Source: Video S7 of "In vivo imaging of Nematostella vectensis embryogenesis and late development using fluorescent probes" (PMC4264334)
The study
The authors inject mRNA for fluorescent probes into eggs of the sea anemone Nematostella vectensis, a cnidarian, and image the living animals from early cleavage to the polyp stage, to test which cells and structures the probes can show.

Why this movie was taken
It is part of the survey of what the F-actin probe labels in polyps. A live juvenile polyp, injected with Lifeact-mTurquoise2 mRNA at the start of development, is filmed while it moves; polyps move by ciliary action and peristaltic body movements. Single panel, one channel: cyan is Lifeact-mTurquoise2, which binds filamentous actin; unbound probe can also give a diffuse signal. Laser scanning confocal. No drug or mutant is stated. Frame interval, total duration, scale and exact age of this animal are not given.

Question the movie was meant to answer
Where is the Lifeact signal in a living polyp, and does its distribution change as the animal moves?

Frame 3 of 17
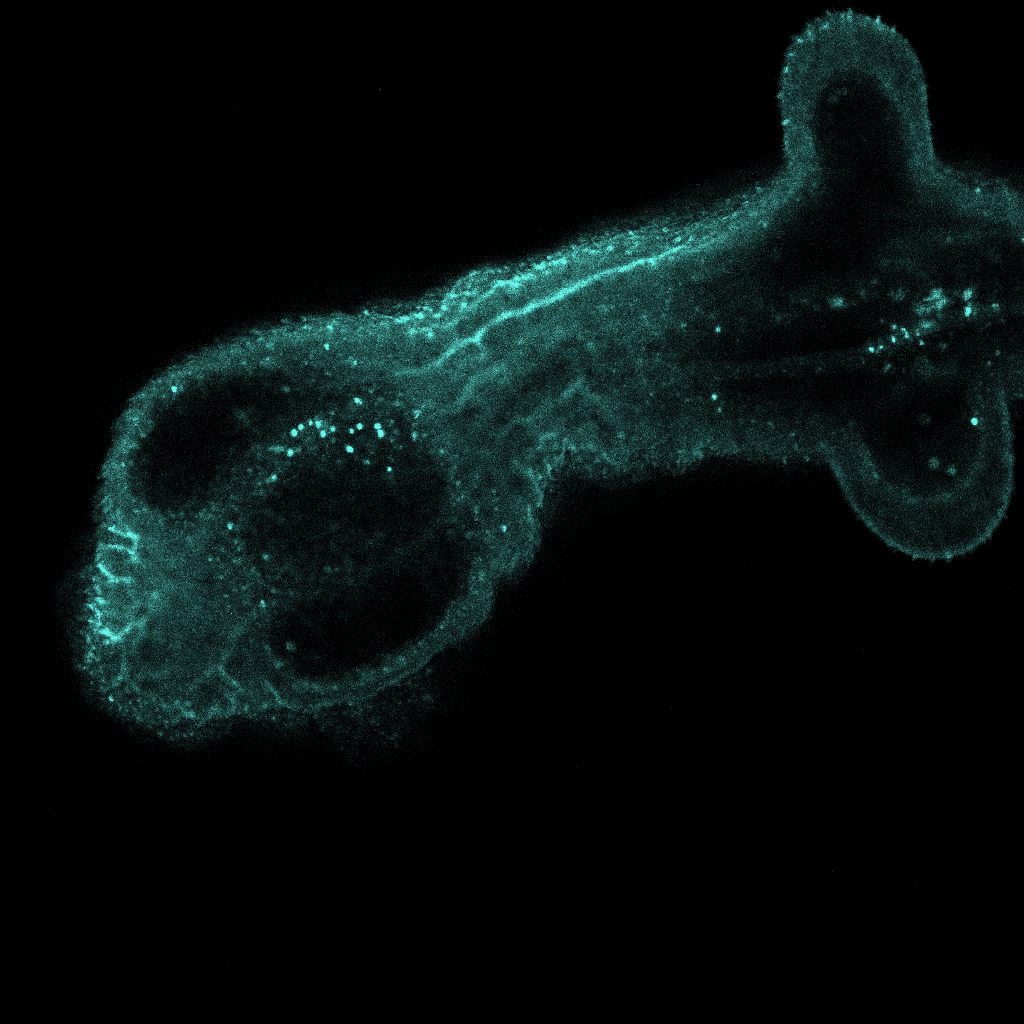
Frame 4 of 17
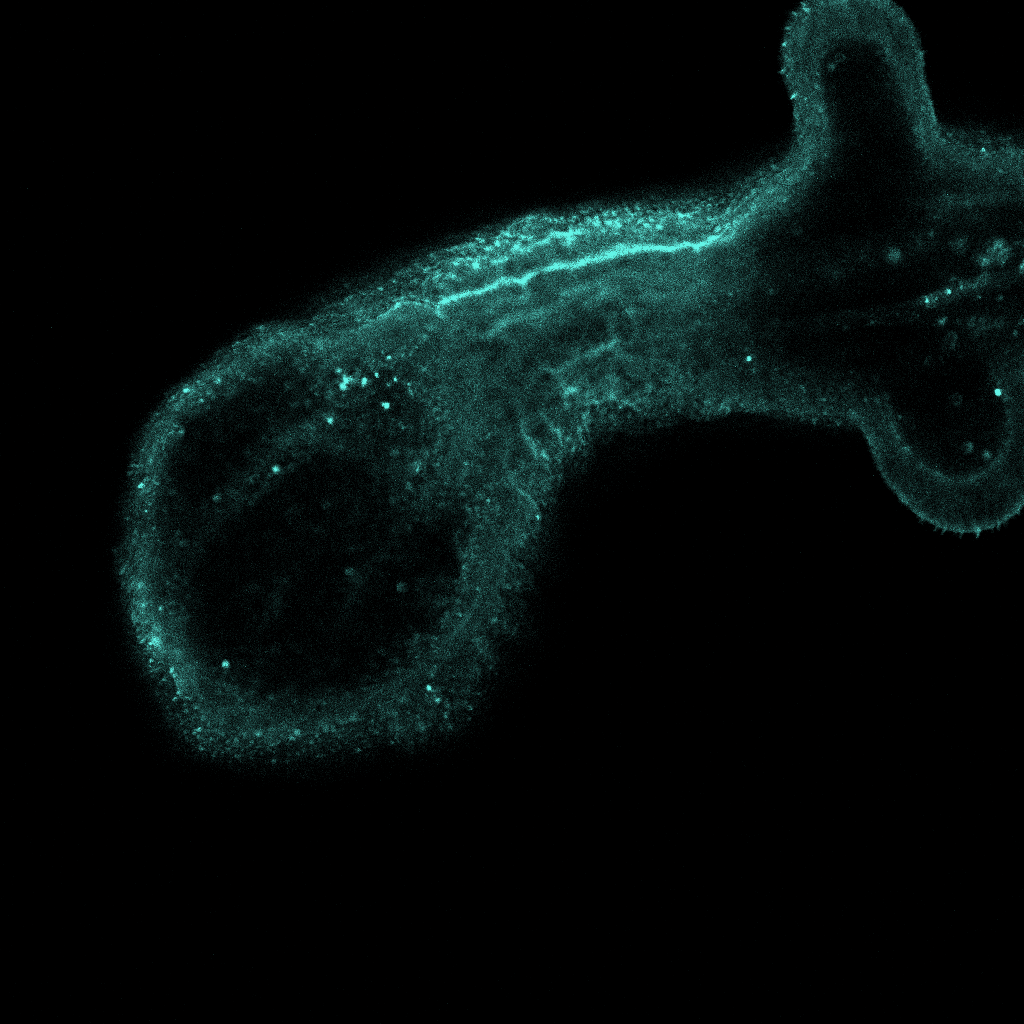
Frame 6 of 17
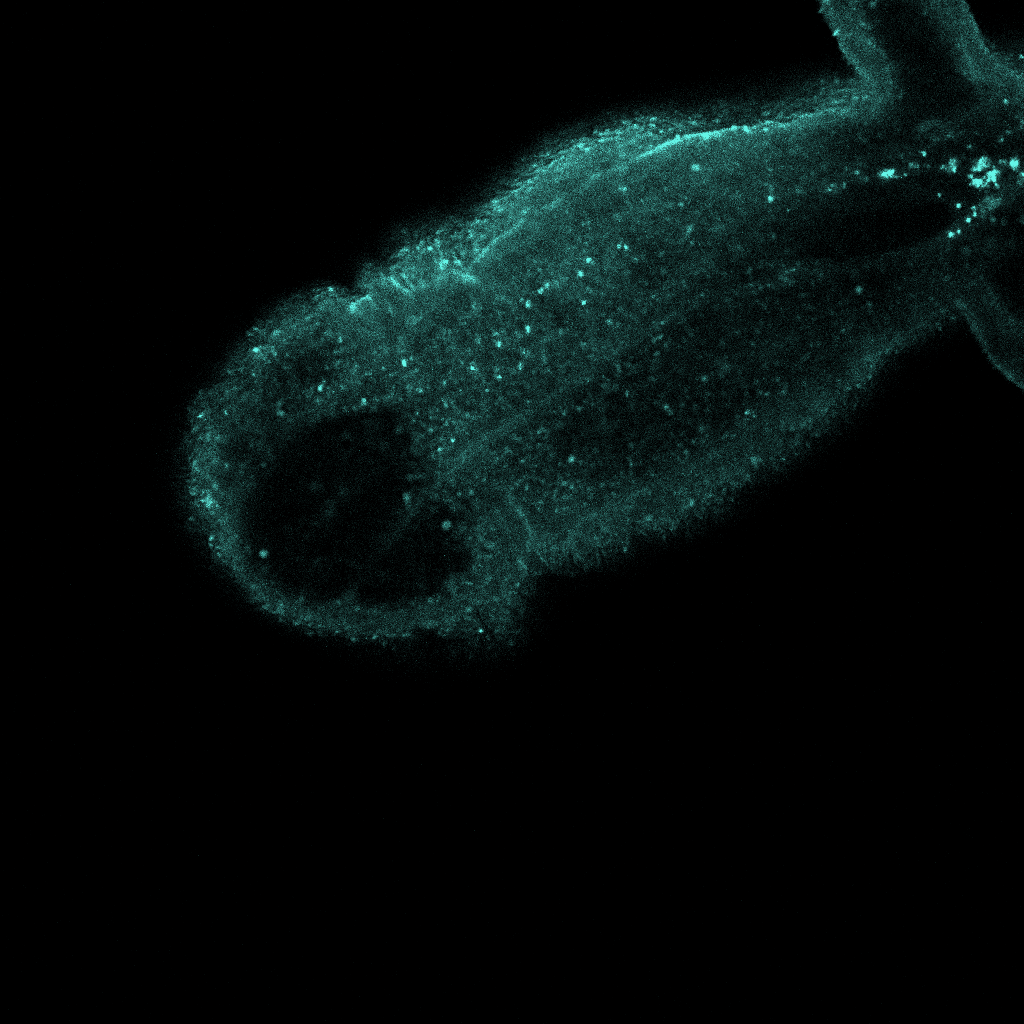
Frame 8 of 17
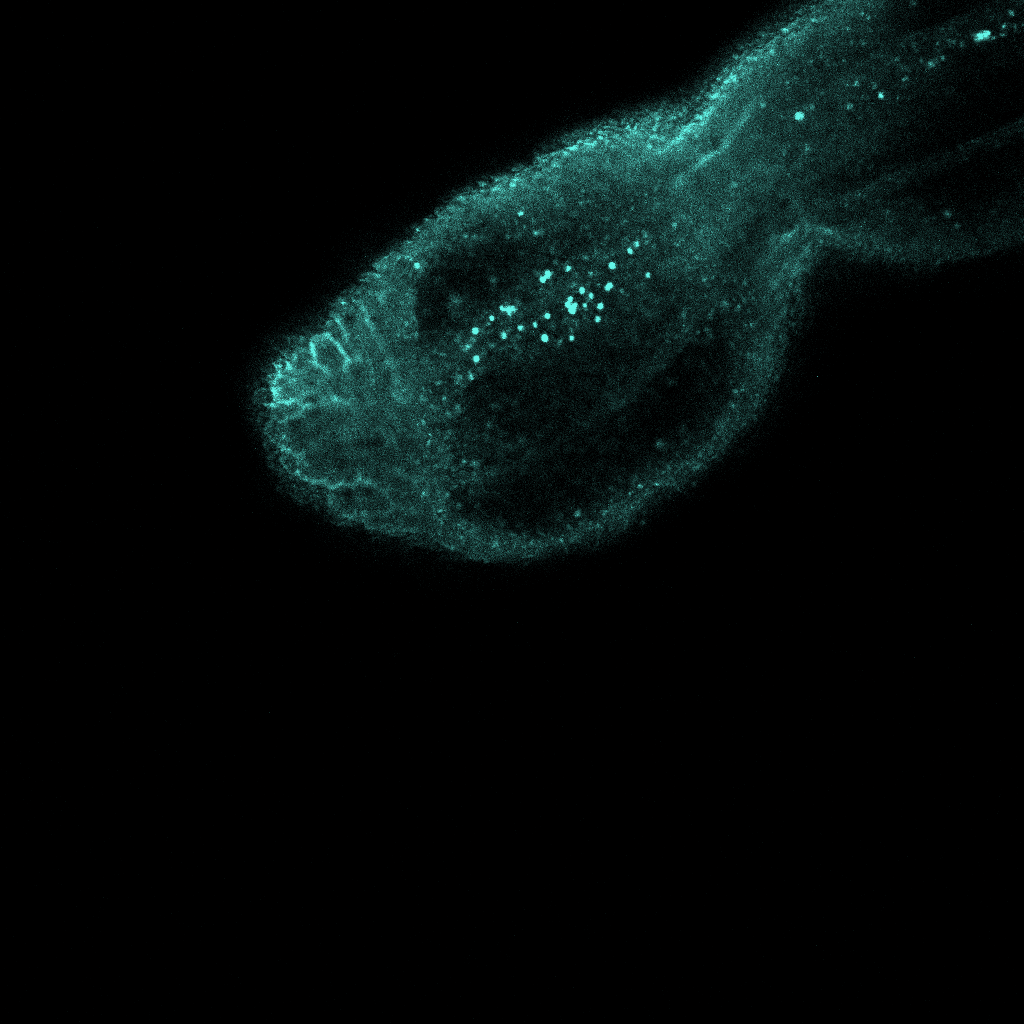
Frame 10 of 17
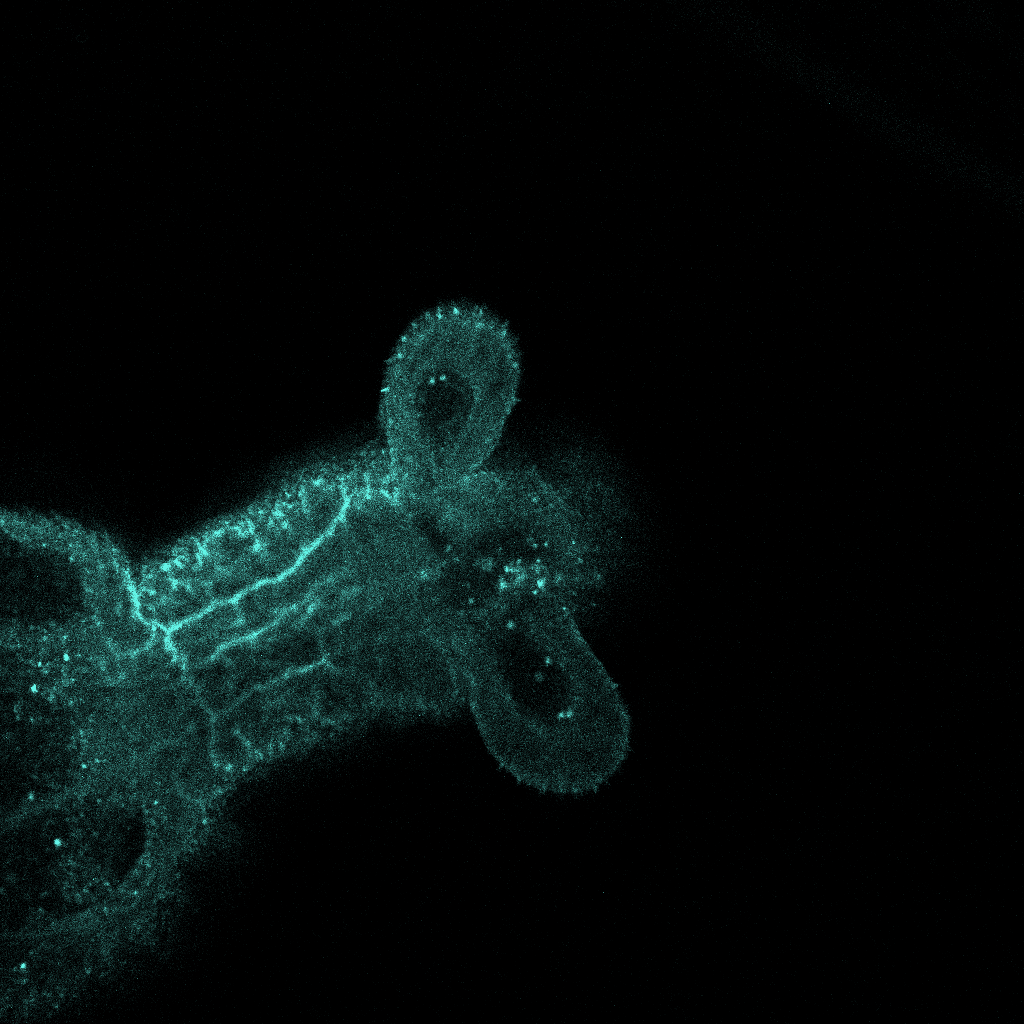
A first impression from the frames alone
In two contraction cycles the part of the line nearest the tentacle is the last long stretch to disappear, although that region relaxes first. Seen: in both followed sequences (frames 3-6 and 10-13) a strong lengthwise line runs toward the base of the same-looking tentacle. As the constriction moves aborally, a smooth oral remnant beside the tentacle persists (frames 6 and 13), while the part toward the mid-column fades. If the line were only a crease that followed local squeezing, its oral part should open first. Inference: it may be a real linear structure such as a mesentery insertion or basal muscle bundle, or a fold at a mechanically fixed site, or a stretch that relaxes slowly. The column also stays narrower close to the head, and this could keep a simple crease closed.

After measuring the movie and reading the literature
Last actin line remains where the neck opens late
After two squeezing waves in one young sea anemone, the last piece of a bright lengthwise actin line remained in the head half of the column, a part that widens late rather than first, so an ordinary crease is a likely but untested explanation.

The test that would settle this, a volume stack with membrane and muscle markers, does not exist here; what the line is remains inference.

A young polyp squeezes its column in rings, and bright Lifeact lines appear where the wall is narrowed. The first reader saw that the mouth-side part of one long line outlasts the rest, and argued that a mere crease should open there first because that region relaxes first.

The line and remnant are real. A line lies along the upper flank in frames 3-5 and 10-12, and a shorter piece remains in 2 of 2 relaxations, frames 6 and 13. Against a background score of 13, frame 13 keeps 32 at 50-100 px from the tentacle corner and frame 6 keeps 40-48 at 100-200 px. So 'nearest the tentacle' holds in 1 of 2; in frame 6 the remnant is further back.

The premise fails. In 4 of 4 relaxing steps the stretch just behind the tentacle gains less width than mid-column, and no alignment within 4 degrees and 20 px makes a mid-column bin the slowest. It is not always the slowest of the whole column: the constriction further back sometimes is.

A crease in a late-opening neck is therefore the likeliest reading. Lines branch into transverse lines, similar networks arise at other constricted levels, and no distinct peak stays at that place in relaxed frames, while mesentery-like bands stay visible elsewhere. Line strength falls with width overall (rho -0.59).

Width alone is not enough. The remnant is in the narrowest bin in 1 of 2 events; within frames the correlation has the wrong sign in 3 of 8; the line is present at 0.91-0.98 of relaxed width, yet absent in narrower frames 2 and 17; and it outlasts neighbouring lines at the same level. Bending, stretch, an oblique section, a parietal muscle bundle (known anatomy) or a true lag could each be responsible.

The paper reports only higher Lifeact around the constriction, with one still (Fig 6I). The nearest later work shows banded myosin at the peristaltic ring. What is left as new is a small descriptive detail: one animal, two relaxations, no time base, and no other polyp movie to repeat it.

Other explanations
1. Mesentery insertion or parietal muscle bundle (about 15%). For: a parietal muscle lies at the base of each of eight mesenteries; phallacidin shows thick lengthwise bundles crossed by circular fibres (Fig 6G). Against: in frame 13 the line is near +10 px and a speckled mesentery-like band near +75 px in the same section; in frames 14-15 such bands remain near +90 and +200 px with no peak at the line's place; frame 11 has lines near 35, 75, 130 and 185 px, closer together relative to width; the line joins transverse lines. The bands seen may be free edges, not insertions, so not excluded.
2. A lag proper: a crease with memory or slowly relaxing actin at a special site (about 12%). For: no line at 0.71-0.78 in frame 2, line at 0.91-0.98 in frame 6; the mismatch in frame 6. Against: one onset-offset comparison, no time base, flank and focal plane not matched, and the oral part opens late.
3. Oblique optical section of the basal layer near the edge, as the main cause (about 13%). For: the remnant hugs the outline in frames 5-6. Against: the line runs well inside the outline in frames 10-12. Not testable with one plane.

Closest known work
PMC4264334 (opened), nearest: same movie, Lifeact increase at contraction; individual lines are not followed. Left as new: only that a piece of one line remained in the oral half in 2 of 2 relaxations of one animal.
PMC9910423 (opened): live Mhc::mNG polyp, myosin enriched at the peristaltic ring in periodic bands; no lengthwise line or remnant in the passages read.
PMC4088927 (opened): parietal, retractor and ring muscles, eight mesenteries; anatomical basis of rival 1; passages read concern fixed material.
PMC13089338 (opened): basement membrane, muscles and hydraulics; no creases during peristalsis in the passages read.
PMC5576072 (abstract only): Hydra Lifeact during budding; different animal and process.

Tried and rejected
My first report said the shoulder 'opens last' and that the remnant is 'roughly where a simple crease should stay closed longest'. The added jitter test narrows this: the oral part opens less than mid-column (4 of 4 steps), but last of the whole column is not robust, and the remnant is in the narrowest bin in only 1 of 2 events. Crease probability lowered from 75% to 60%.
Changing the relaxed reference to frame 14 or 15 alone gives 0.91-1.00 (frame 6, 100-200 px) and 0.94-0.97 (frame 13, 50-100 px), so the residue stays.
First straightening misplaced the tentacle base in frame 6; redone. Peak display value is 245 in every frame, so clipping of bright pixels cannot be ruled out; largest frame changes lie outside the two sequences. Lower-edge ridge comparison detects lines only in frames 10-11. Longitudinal averages find no distinct peak at the line's place in frames 14-15, while they do show the line in 11-13 and the mesentery-like bands. Searches found no report of the remnant.

